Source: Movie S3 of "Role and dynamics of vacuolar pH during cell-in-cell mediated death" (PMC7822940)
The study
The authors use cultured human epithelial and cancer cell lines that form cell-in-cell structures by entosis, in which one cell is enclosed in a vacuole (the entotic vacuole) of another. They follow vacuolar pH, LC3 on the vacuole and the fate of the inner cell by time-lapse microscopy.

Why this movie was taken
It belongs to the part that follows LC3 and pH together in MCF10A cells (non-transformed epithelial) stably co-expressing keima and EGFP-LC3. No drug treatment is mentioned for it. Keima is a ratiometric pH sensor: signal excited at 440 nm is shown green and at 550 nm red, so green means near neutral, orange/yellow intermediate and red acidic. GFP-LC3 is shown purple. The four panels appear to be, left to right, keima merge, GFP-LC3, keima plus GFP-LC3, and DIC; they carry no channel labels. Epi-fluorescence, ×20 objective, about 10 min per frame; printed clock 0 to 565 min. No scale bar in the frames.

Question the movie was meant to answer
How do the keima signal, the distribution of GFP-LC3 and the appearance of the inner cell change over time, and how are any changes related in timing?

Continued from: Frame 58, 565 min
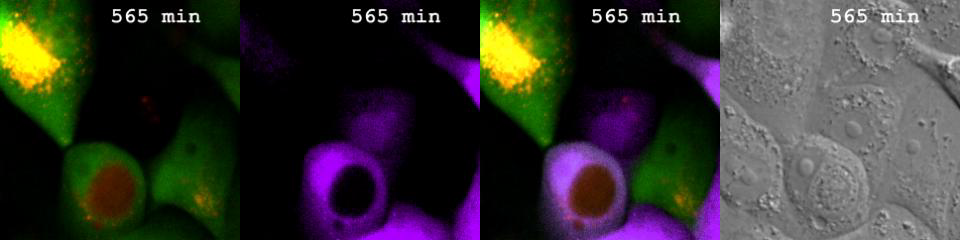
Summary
In entosis, a host encloses a living cell in a vacuole made from its plasma membrane and can kill it by acidifying that vacuole. The inner cell starts intact, round and dense, with dim, nearly neutral to slightly orange keima. From 65 to 115 min the vacuole wall crinkles and its fluid space shrinks, reopening by 135 min before the vacuole closes tightly around the inner cell at 155 min. A GFP-LC3 ring appears at 155 min and is most continuous at 165 min. Over the same frames the inner cell turns from opaque to pale, with a visible nucleus-like centre. Its keima shifts modestly at 155 min, clearly by 165 min and to red by 175 min, while host cytoplasm stays neutral. From other work, V-ATPase helps trigger this LC3 lipidation, LAMP1 arrives before LC3, and transient LC3 just precedes inner-cell killing (PMC9082624); fusion and death were not resolved here. The ring thins from 185 min and is absent in bright frames from 205–215 min onward, but acidity persists. The vacuole's profile narrows and widens as the host contracts and spreads, without lasting collapse. Its contents slowly coarsen from about 345 min and remain acidic to 565 min.

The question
The movie answers this partly. The order is LC3 ring with mild keima change (155 min), strongest ring with clear acidification and a changed inner-cell appearance (165 min), red keima (175 min), ring loss (185 to about 205–215 min), and much later coarsening (from about 345 min). LC3 recruitment and acidification are thus nearly simultaneous, and both precede visible breakdown of the contents by hours. Which begins first is unsettled: frames are 10 min apart, brightness jumps between frames, and the ring first appears in a brightened frame. The 145, 155, 165 and 175 min frames show the main transition; 215, 415 and 565 min show acidity without a ring. The narrowing at 415–445 min mirrors host contraction and is not good evidence of digestion. One pair without inhibitors cannot show that LC3 causes acidification, and the time of inner-cell death is not marked.

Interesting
First, the vacuole's fluid space shrinks, reopens and closes before or as the LC3 ring appears. Osmotic or ionic change might help trigger LC3 recruitment, as disturbed ion balance does on other single-membrane compartments (PMC9082624). I am confident of the volume changes but not of the link. Chloride-channel or osmotic perturbation, with and without V-ATPase inhibition, would test it.

Second, the inner cell changes abruptly at 155–165 min, then keeps an outlined nucleus-like centre for hours. It may die, swelling slightly, as the LC3 coat forms, with digestion lagging because hydrolase delivery or activation is limiting. I am fairly sure of the change and the delay, less of their causes, since keima is acid-stable and could hide early degradation. LAMP1, a cathepsin activity probe and a cell-death dye could be followed together.

Third, a small side vacuole beside the entotic vacuole holds red keima from about 65 min, some 90 min before the inner cell acidifies, and persists to the end. It is therefore more likely a host lysosome or autolysosome than a bud carrying acidified inner-cell material. I am fairly sure it is separate, less sure of its origin or whether it supplies acid to the entotic vacuole. Expressing keima only in inner cells and imaging faster in three dimensions would test this.

